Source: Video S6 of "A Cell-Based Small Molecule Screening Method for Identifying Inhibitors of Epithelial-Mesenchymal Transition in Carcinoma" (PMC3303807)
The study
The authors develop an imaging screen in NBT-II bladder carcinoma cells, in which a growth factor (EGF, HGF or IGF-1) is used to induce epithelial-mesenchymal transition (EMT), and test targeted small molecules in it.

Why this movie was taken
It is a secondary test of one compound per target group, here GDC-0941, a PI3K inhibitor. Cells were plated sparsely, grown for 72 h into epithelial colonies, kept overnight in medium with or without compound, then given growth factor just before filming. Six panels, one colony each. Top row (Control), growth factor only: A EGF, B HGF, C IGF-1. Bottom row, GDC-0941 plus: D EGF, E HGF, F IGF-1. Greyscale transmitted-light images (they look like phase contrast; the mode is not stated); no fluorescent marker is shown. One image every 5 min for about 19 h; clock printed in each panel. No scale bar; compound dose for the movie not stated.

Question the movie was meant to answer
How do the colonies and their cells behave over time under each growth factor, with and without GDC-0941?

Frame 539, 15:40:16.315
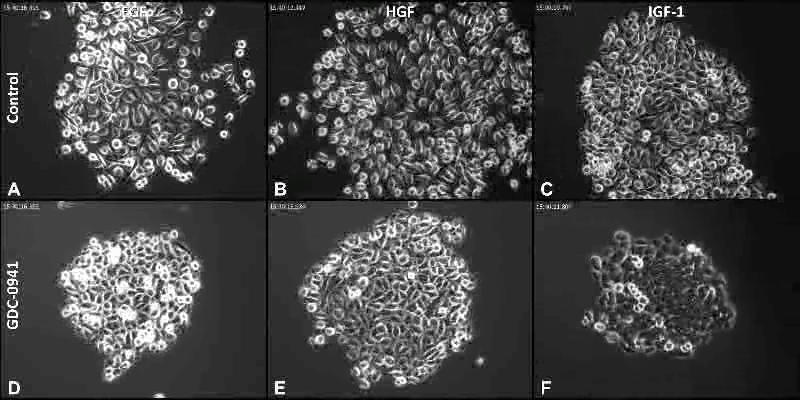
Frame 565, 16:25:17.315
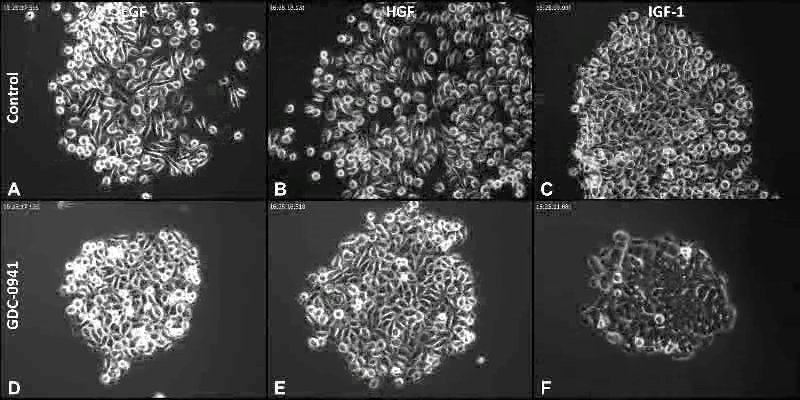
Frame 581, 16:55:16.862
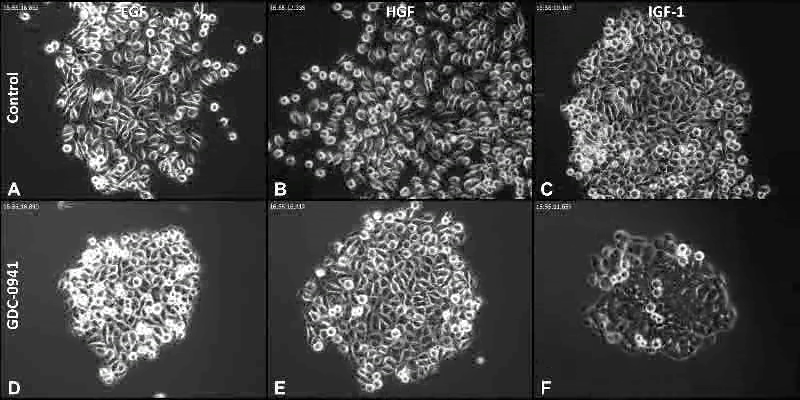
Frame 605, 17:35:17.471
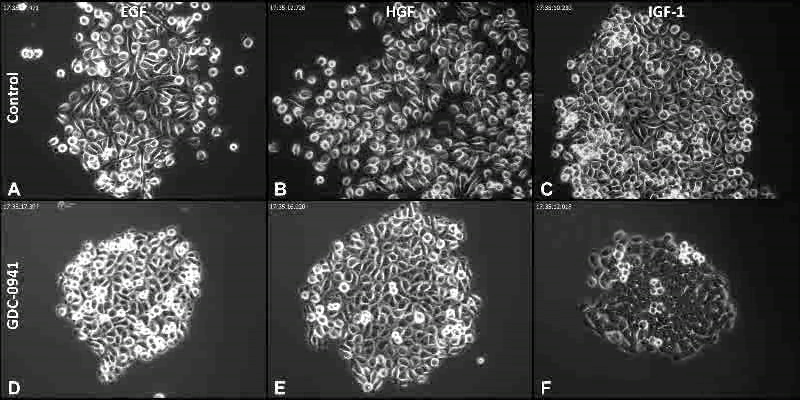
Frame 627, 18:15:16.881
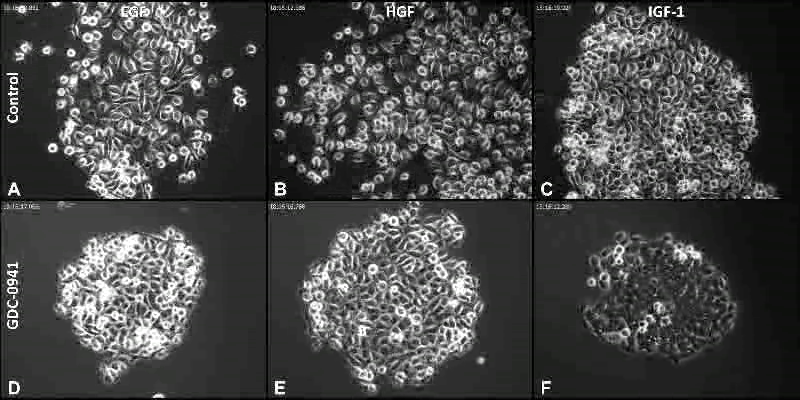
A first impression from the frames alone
Spindle cells fan radially around a spot before and while a hole opens there. Seen: in the HGF close-up, narrow cells form an arc at frame 576 and radiate from a small dark centre at 581. A wider gap ringed by radially pointing cells follows at 595-605 and is shrinking by 613. Spindles also fan around an interior gap in the EGF control at about the same time. Inference: elongated cells may order like a nematic, and holes may open where orientations converge (aster-like defects), because outward traction is concentrated there. That would make the site of junction failure partly predictable from cell alignment, not only from local junction strength. The alternative is that the hole opens first and its edge cells simply turn to pull on it.

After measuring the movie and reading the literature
Cells fan out before one hole opens
In one colony of scattering bladder cancer cells, cells pointed towards a spot for about half an hour to an hour before a short-lived hole opened there (1 event), but across eleven colonies lasting star-shaped arrangements were followed by holes no more often (24 of 116) than similar-looking places without them (270 of 1098).

The general claim failed its test, and its mechanism could not be tested. The first reader saw spindle cells point at a spot in an HGF-treated NBT-II colony before a hole opened, and proposed that orientation defects choose where a loosening colony tears. There is no traction or junction signal here, and half-integer defects are not resolved.

The single event (1 of 1 colony) is real. A radial-order score, checked on synthetic asters, rings and random cells, rose at frame 551, peaked at 0.42 at frame 571 and stayed at 0.26 or more to frame 587; the colony's 99th percentile is 0.25. Surrounding cells did not move outward while order built up. They moved outward from 573 to 591 as the gap grew to about 300 px, then moved back and closed it by 607. Alignment therefore peaked some 30 minutes before the main gap. Against a clean sequence, a sub-cell dark patch showed at 561-565, the place was already dim, and dark areas carry codec ghosts. The companion claim is half right: fans are clear in the EGF control, but no enclosed gap was detected at 593-613.

I then opened five other movies, removed reused control panels, and asked how often an aster in closed tissue is followed within an hour by a gap, against texture-matched places in the same image. Strong asters: 60/359 against 618/3535. Persistent asters in a fully closed surround: 24/116 against 270/1098. In the colony of the finding, 2 of 31 strong asters were followed by a gap, one being this event, against 17/310. Rings did no better than their controls. Low local texture raised gap probability about five-fold between extreme quartiles, so the method can detect a predictor.

Some results point the other way: radial order was raised 25-30 minutes before 45 gap onsets (p=0.003-0.004, uncorrected; pooled p=0.15), slightly raised just before onset, and asters exceeded rings (p=0.04), though their matched places differed likewise. A small or minority role remains possible.

The likeliest account, by inference, is that gaps open where the dispersing sheet is already thin while asters come and go. The source paper uses the videos only to show inhibited migration, and Figures 1, 4 and 5 show neither orientation nor gaps. The nearest paper opened, PMC13469578, already links nematic defects to outward flow and spontaneous holes. What is left is one well-ordered NBT-II event and a useful null across 11 panels.

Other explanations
1. Orientation defects concentrate traction and nucleate holes (first reader), about 10%. For: radial order precedes outward flow and the main gap in 1 event, with two look-alikes and the raised lags in a check. Against: no excess over texture-matched places in three versions of the test. Needed but not possible here: traction, junction imaging, cell-segmented defects. Matching on texture could also remove part of a causal path.

2. The gap opens first and edge cells turn to it, about 10% for this event. For: a sub-cell dark patch at 561-565 precedes the R peak, and the place was already dim. Against: R reached 0.36 at 553, before that patch, and stayed at 0.30 or more while the patch was closed at 567-579.

3. Codec or display artefact, about 5%. For: block ghosts in dark areas. Against: cells are seen to move apart and return over many new images, with block-match quality about 0.7.

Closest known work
Nearest opened: PMC13469578 (opened at keyword passages), a multi-phase field model in which pairs of +1/2 nematic defects generate outward flow and spontaneous, often transient, holes. It summarises MDCK experiments (its ref. 20, not opened) in which holes on soft substrates form at +1/2 and -1/2 defects, with tangential alignment of edge cells thought important. Same: alignment, then outward flow, then a hole that can heal. Different: half-integer defects in an epithelium on soft gel with tangential edge cells; here one aster-like radial arrangement in an EMT colony in a culture plate. Left as new: that one description in NBT-II, plus the null across 11 panels.

PMC8478414 (opened at passages): radial alignment of fibroblasts at confined pattern edges; no spontaneous gaps.

Search extract only, not opened: PMC10372565 (imposed +1 defects, fibroblasts, density), PMC11925399 (strain and rupture at asters in Hydra), PMC5379206 (HGF and tension in MDCK islands). Nothing was found on NBT-II alignment and gaps.

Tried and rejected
- Fixed-position look-back from 45 gap onsets: R about 0.16 against 0.14 at lags -8 to -5; small centre excess at lags -2 and -1.
- Motion-tracked look-back: isolated lags at p=0.003-0.004, pooled p=0.15; R of 0.33 or more before 7/45 gaps against 14/135 controls.
- Strong asters forward in time: 60/359 against 618/3535; asters against rings p=0.04, explained by matched controls.
- Persistent asters: 33/186 against 293/1791 within 15 px, 84/186 against 762/1791 within 25 px; no excess.
- Persistent rings seemed to predict gaps within 25 px (190/321 against 1254/3167, p=2e-11). This vanished when gaps already open within 25 px were excluded and mean texture was matched too (28/127 against 294/1198), so I treat it as a nearby-gap effect.
- The strict onset list missed the named event (probably because of its earlier dark patch); it was analysed separately.
- Events are pooled across panels and not fully independent, so p-values are approximate.
- Pairs of half-integer defects were not resolved.
- One batch script returned nothing; the missing panels were redone.

